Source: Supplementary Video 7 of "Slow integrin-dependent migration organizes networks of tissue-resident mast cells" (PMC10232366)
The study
The authors ask whether and how integrins, the receptors that attach cells to extracellular matrix, control the movement, positioning and organization of mouse mast cells, in ear skin and in culture. To interfere with integrin function they delete talin-1 (Tln1), a protein that activates integrins and couples them to F-actin.

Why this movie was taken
It is part of the 3D culture experiments, in which Matrigel serves as an in vitro mimic of the dermal interstitial space. Tln1−/− bone marrow-derived mast cells were embedded in the gel with stem cell factor (KIT ligand), their main growth and survival factor. The movie opens with a title card, then shows a single panel of Tln1−/− cells; there is no wild-type panel. It is phase contrast brightfield, greyscale, with no fluorescent marker. The time-lapse covers 9 h; the frame interval is not stated, and no clock or scale bar is visible in the frames supplied.

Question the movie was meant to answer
How do individual talin-1-deficient mast cells behave in a 3D matrix over several hours, in shape, number and position relative to one another?

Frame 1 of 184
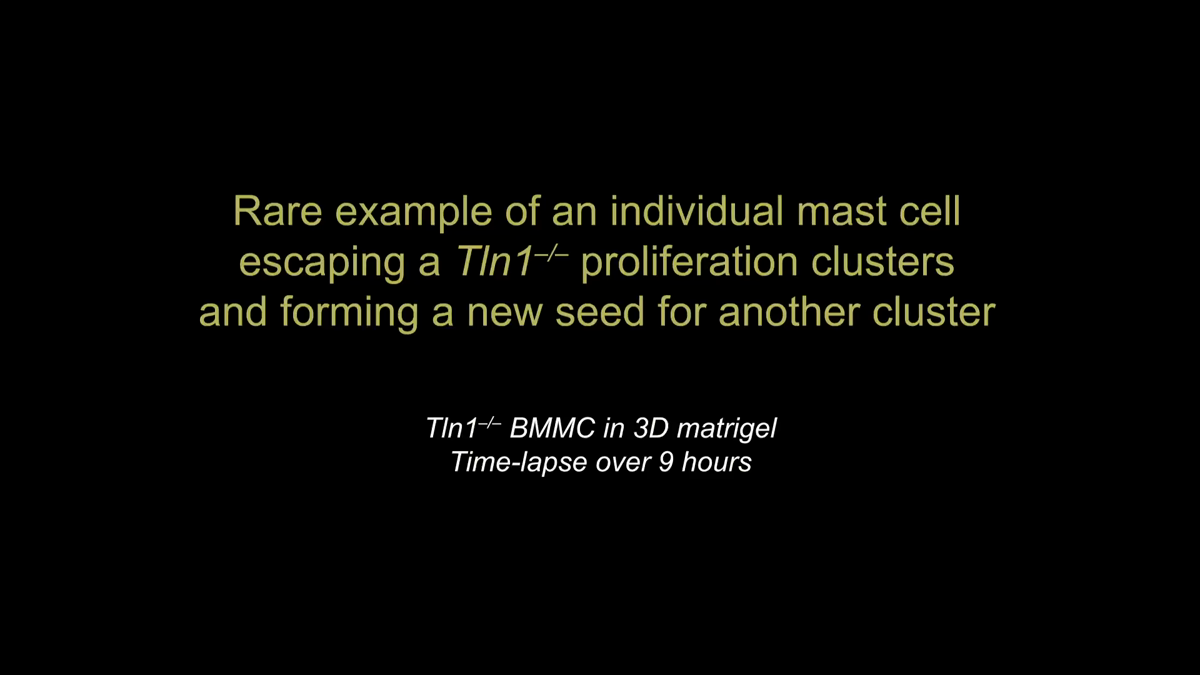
Mast cells are long-lived tissue-resident immune cells that settle in the dermal interstitium, where KIT signalling, driven by stem cell factor, keeps them alive and lets them divide. To move through matrix, they normally use integrins: talin-1 binds integrin β-subunit tails, switches the receptors to high affinity and links them to F-actin, so that actomyosin force can pull against laminin, collagen IV and other ligands, all of which are abundant in Matrigel. Many other leukocytes can move through 3D matrix without integrins, by squeezing and pushing through gaps, so how far mast cells depend on this grip is a real question. Here the Tln1−/− cells keep their growth signal but should lack a working integrin–actin clutch. If they divide but cannot crawl apart, daughters would probably stay together and build up clonal clusters.

No cells are visible yet, so their starting state is unknown; the opening card names only Tln1−/− BMMCs in 3D Matrigel, followed for 9 hours. The authors announce a "rare example" of one cell leaving a proliferation cluster and seeding another, which implies that most cells stay put. That remains their claim until the cells appear, and with no wild-type panel, a single escape cannot measure how much motility was lost.

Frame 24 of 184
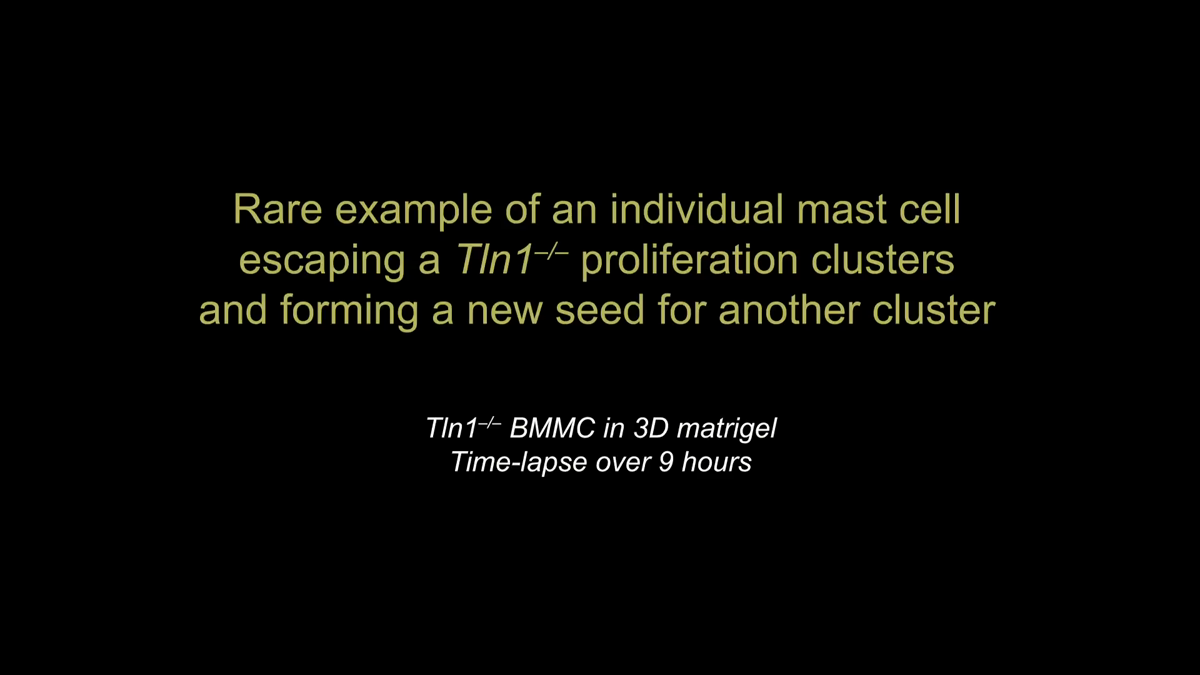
The Tln1−/− mast cells have still not appeared: the title card holds unchanged through frame 24, so this interval says nothing about their shape, division or movement. These frames are also not culture time, so the 9 h of cell behaviour must be spread over the remaining frames or fewer, and any rate worked out from the full 184 would be wrong.

When the cells do appear, the useful test is how a cell leaves its cluster. A cell that pushes out a front, elongates and travels through the gel would show that some movement persists without talin-1, probably driven by actin protrusion and cortical contraction. A rounded cell merely displaced by its dividing neighbours would not. Seeding a cluster further requires that the departed cell divides and its daughters stay beside it.

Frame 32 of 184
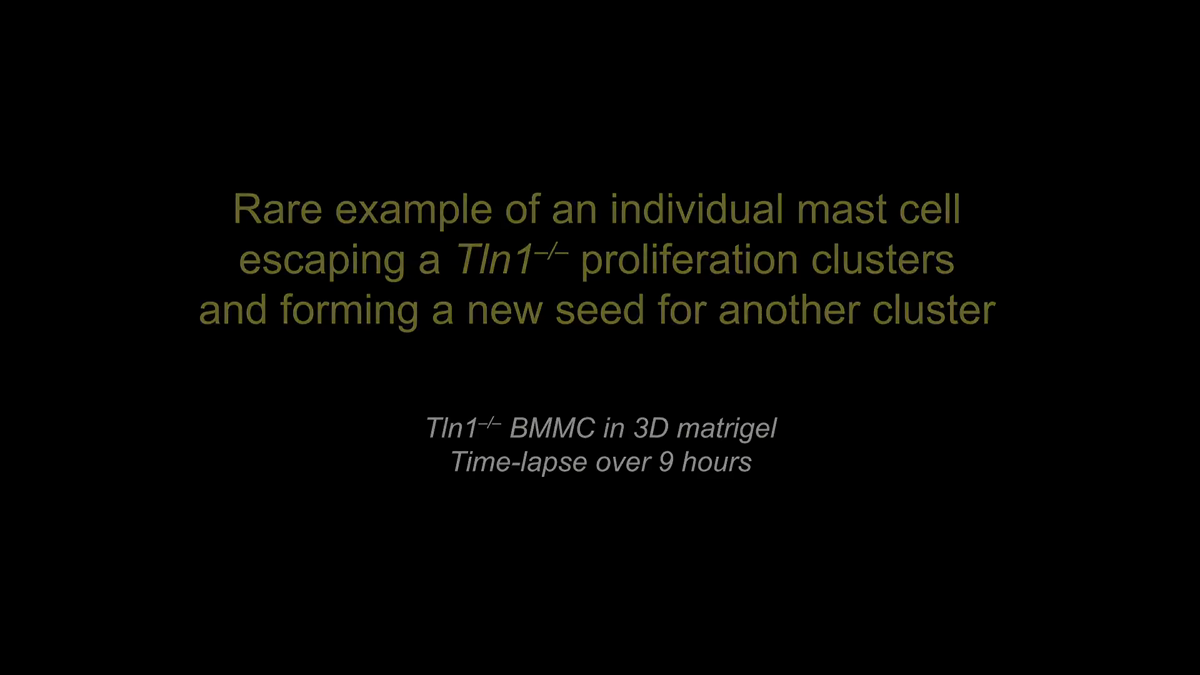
The Tln1−/− mast cells are still out of view: the title card is only fading, so this interval shows nothing about their growth or movement, and culture time has not visibly started.

The 9 h window does limit what the cells can show. Cultured bone marrow-derived mast cells usually take most of a day or longer to double, even with good growth factor supply. Any multicellular cluster present when the gel appears was therefore probably built before recording, and most cells should divide once at most. An escaping cell could cover real distance in 9 h, but its "new seed" would probably be just one cell or a pair of daughters, with a full second cluster left to inference. The first view of the cells also cannot prove that a cluster is clonal, because cells embedded close together, or sticking to one another, would look similar.

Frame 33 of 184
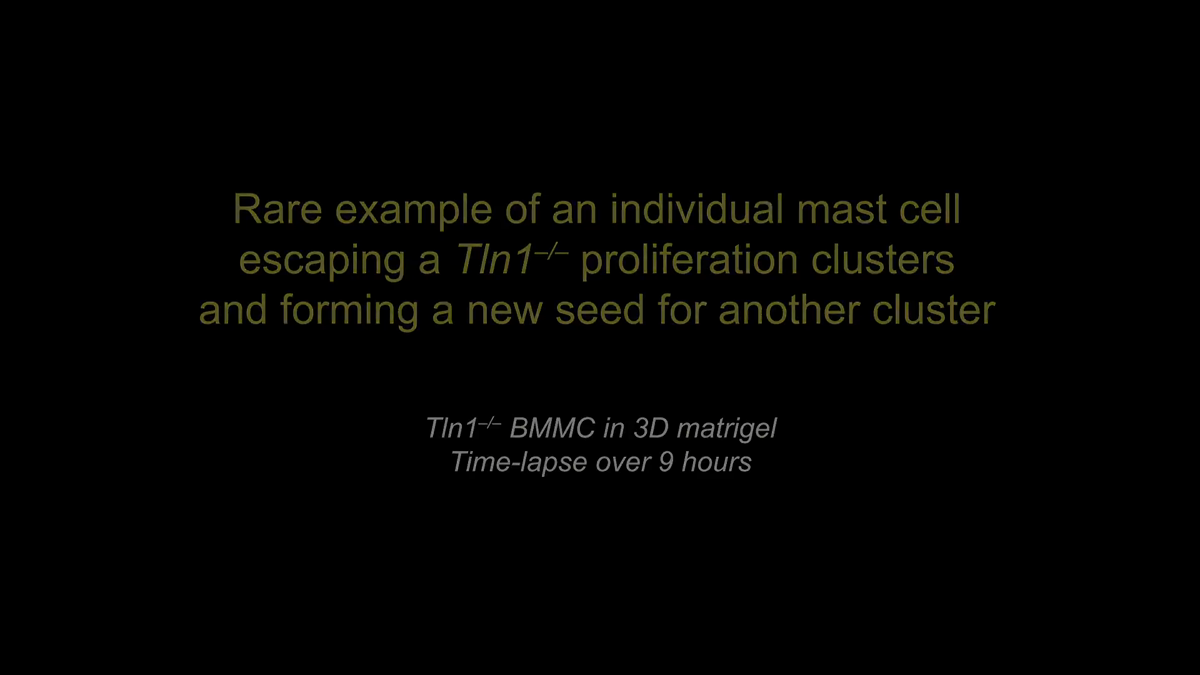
The Tln1−/− mast cells are still not visible: only the title card fades further between these two frames, so nothing can be said yet about their shape, division or movement, and the earlier expectations stand untested.

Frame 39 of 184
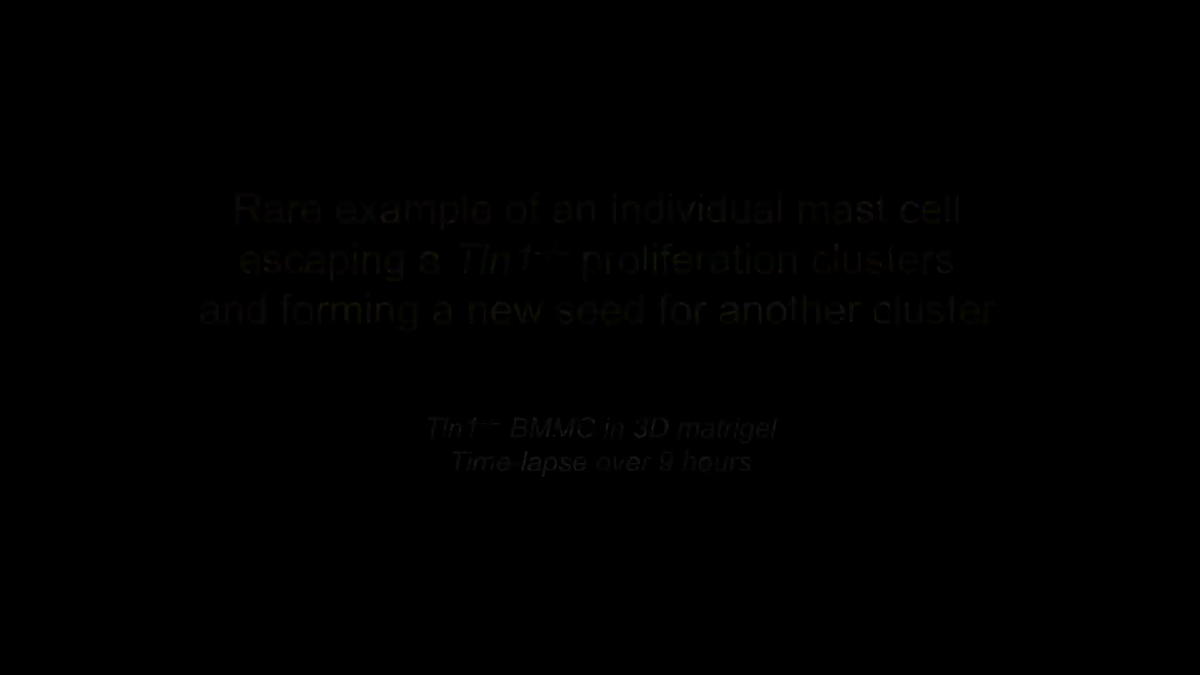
The Tln1−/− mast cells have still not come into view: the title card fades almost to black by frame 39, so nothing about their shape, division or position can be read from this interval, and the question of whether they can leave a cluster without talin-1 remains open.

With at most 145 frames left for 9 h of culture, each later frame should stand for roughly 4 minutes or more on average, if the recording is played evenly. Mammalian cells usually stay rounded in mitosis for about half an hour to an hour, so a division should probably span several frames and be distinguishable from a cell that is merely rounded because it lacks matrix grip. Protrusions that form and retract within a minute or two, such as blebs, would probably be missed or caught only as single-frame shape changes.

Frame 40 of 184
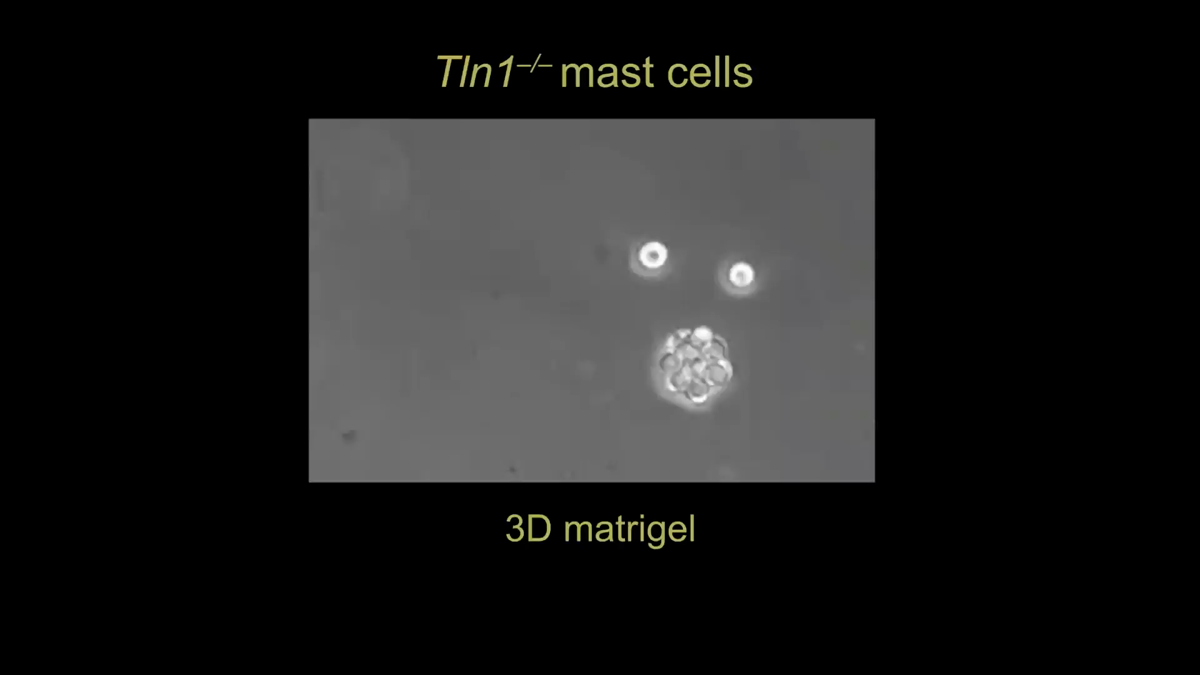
The Tln1−/− mast cells come into view already organized as one compact cluster with two solitary cells close by, so the cluster formed before recording began. About a dozen cells can be made out in it, and more probably lie above or below focus. If it grew from one founder, that means roughly four rounds of division, or days of growth under KIT signalling with daughters failing to disperse. Cells embedded or stuck together could look the same.

Nearly every cell is rounded, with no elongated body or leading protrusion, as expected if integrins cannot couple actin to the matrix. The clustered cells keep distinct round outlines rather than merging into a smooth epithelial-like ball, so the gel may hold them together as much as mutual adhesion does.

The two solitary cells are strongly refractile, meaning thick and rounded. They may be earlier escapees or separately embedded cells that have not divided; only a departure seen here can count as escape. One bright cell bulges at the cluster's edge nearest them, but a single frame cannot distinguish mitotic rounding, loosening or a different focal height.

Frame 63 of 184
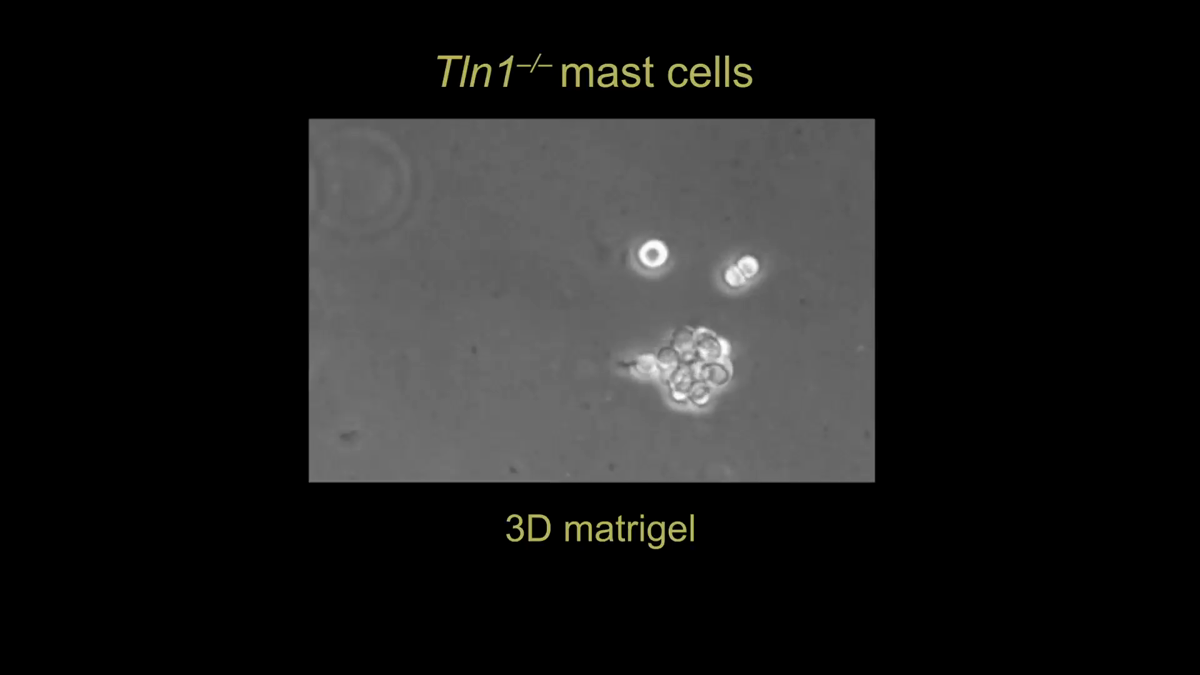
One Tln1−/− mast cell is now leaving the cluster under its own power. Its thin process first reaches into the gel at frame 58, and by frame 63 the cell body has followed, drawn out behind a narrow front but still touching its neighbours. This process-first sequence argues against passive displacement by dividing neighbours. Actin-driven protrusion probably opens or finds a gap, and cortical contraction brings the body through with little integrin grip. Talin-2 is reported to be absent from blood cells [PMC9198492], so it is a less likely substitute than talin-independent adhesion, although mast cells would need testing. At roughly 4 minutes per frame, emergence takes about 20 minutes. The bright bulging cell I noted earlier was not the leaver, which exits from a different side.

Between frames 61 and 62 one solitary cell becomes two round, touching cells, each about 0.8 of its diameter. Two such cells together match the original volume, as expected from an equal division. KIT-driven proliferation therefore continues without talin-1, and the daughters start out together. The other solitary cell barely moves, while the clustered cells shift against one another, so they are not rigidly bound.

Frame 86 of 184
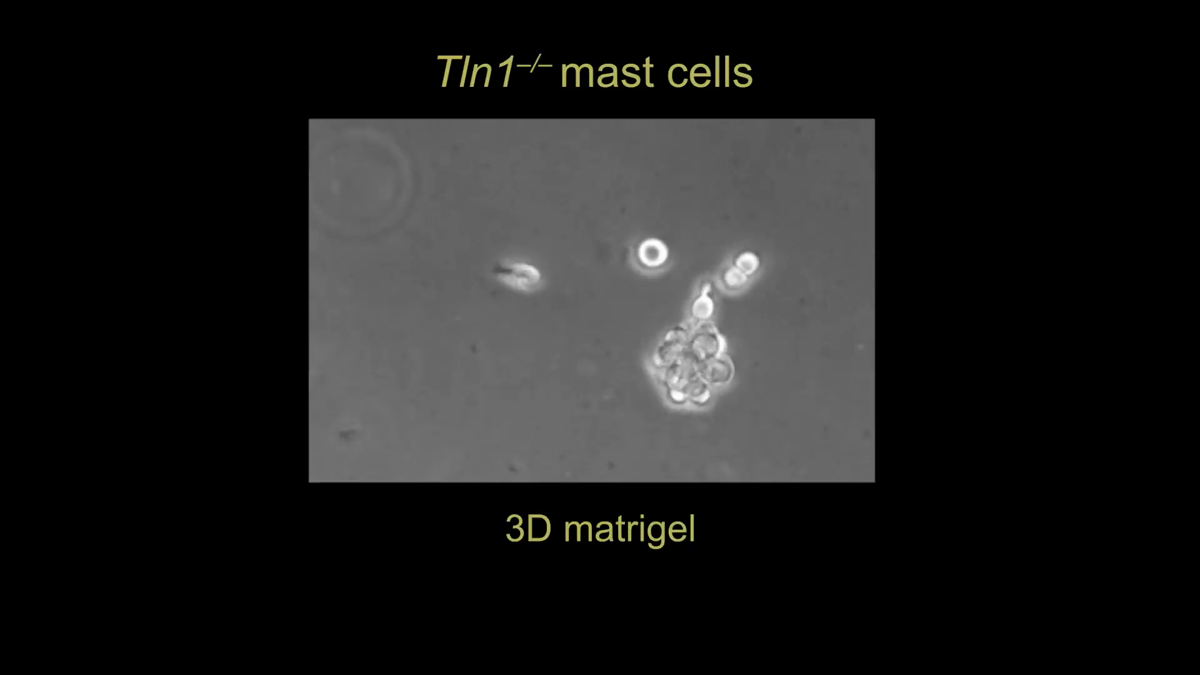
The first Tln1−/− mast cell breaks completely free by frame 67 and crawls about two cluster diameters through the gel, so talin-1 is not strictly required for locomotion here. Its front forks at frame 67, a single thin process then leads by frames 71–75, and the body follows along a curving path before nearly stalling by frames 82–86. The cell probably probes for gaps and squeezes its body through; the stall could reflect denser gel, lost polarity or lack of grip.

A second cell starts leaving from the side of the cluster facing the daughter pair: a knobbed process appears by frame 75, and the body is pulled out behind it by frame 86, still joined to the cluster. The repeated process-first sequence suggests a shared escape mechanism, although the heading toward the pair could be chance.

The daughters stay touching and the solitary round cell stays put, so motility differs strongly between cells sharing the genotype.

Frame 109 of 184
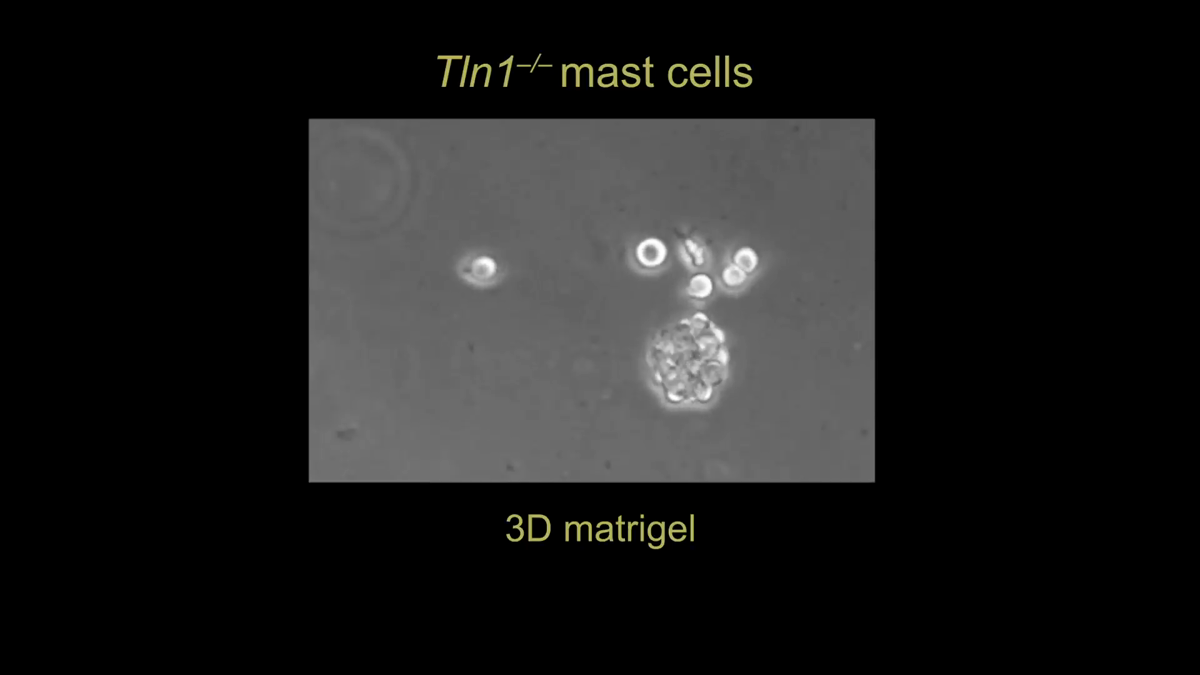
The second Tln1−/− mast cell finishes its escape, and a third follows it out of the cluster within minutes. The second cell's body clears its neighbours by frame 90, its knobbed process shrinks, and it rounds up by frame 97. At frame 99 a tip pushes out of the cluster just behind it; at frame 100 a cell body bridges the gap, and by frame 101 it lies alongside the round cell with the gap empty again. A process then reaches beyond the round cell, forks, and draws the elongated body past it by frames 106–109.

The round cell keeps its place and size, and the newcomer is seen crossing from the cluster, so this is a third departure rather than a division. It takes under about 10 minutes, against about an hour for the second cell's exit, probably because gel opened by the second cell gave less resistance.

The first escapee has not stalled for good: it advances about one more cell diameter by frame 95, slides back about one and a half by frame 102, then returns by frame 107, mostly rounded with a short process in front. Moving both ways along one line suggests that it reuses its own channel and that its polarity flips. Pointed bulges at the cluster's side retract by frame 109: some protrusions fail to become exits. The daughter pair remains touching.

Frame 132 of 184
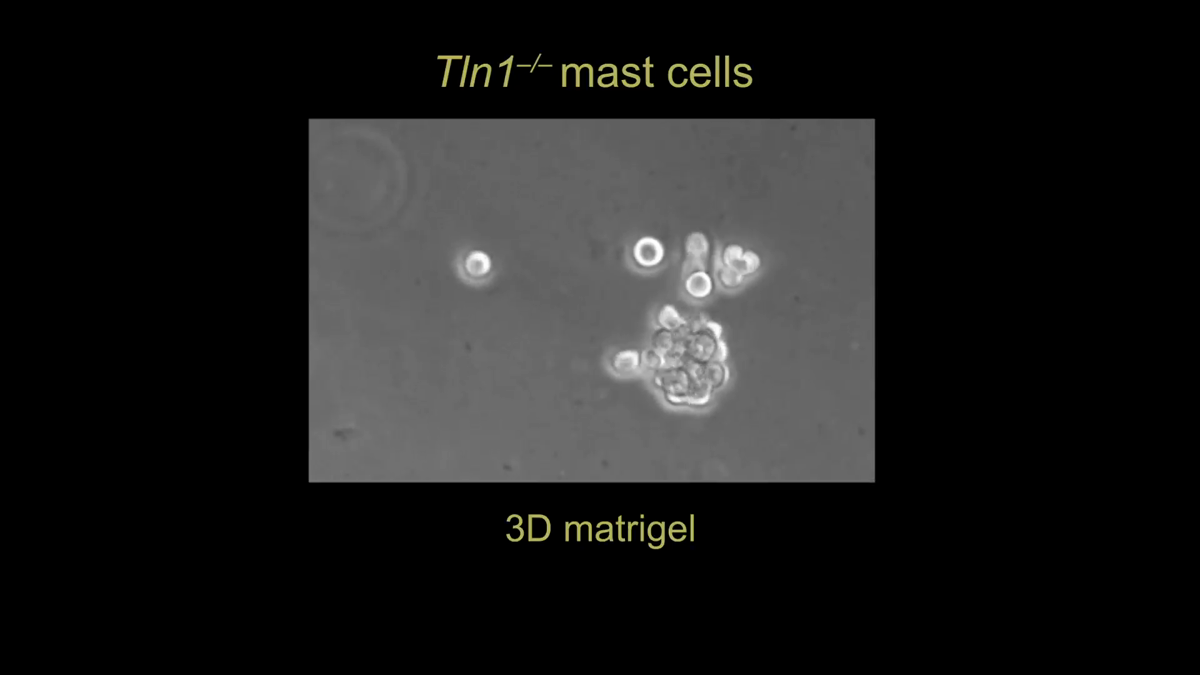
A further Tln1−/− mast cell is emerging, and escape proves to be stop-and-go. A bulge sits on the cluster's flank from frame 113 to 128, roughly an hour, then within about 15 minutes most of a cell body projects into the gel, still joined to its neighbours. A second pointed cell protrudes from the cluster's top. The long wait probably reflects failed probing before a gap gives way to protrusion and contraction.

The free motile cell narrows to a dumb-bell at frames 115–118 and becomes a single small round cell again by 119, so a waist here is a shape change and not a division. It extends a process away from the cluster at frame 124, rounds up with a thin process pointing back at frame 128, and by frame 132 stretches back to touch the round second escapee. It evidently repolarizes, so cells can regroup by contact as well as by division.

In the former pair, the daughter farther from the cluster becomes two cells between frames 113 and 114, and at frame 132 the other abruptly broadens and dims, so four cells are possible. A second division only about 3.3 h after the first is implausibly fast, so a hidden overlapping cell or a newcomer may contribute.

The first escapee makes another round trip of about one and a half cell diameters each way between frames 108 and 116, then only small excursions, with a short process still forming at its outer side. It remains motile but gains little ground.

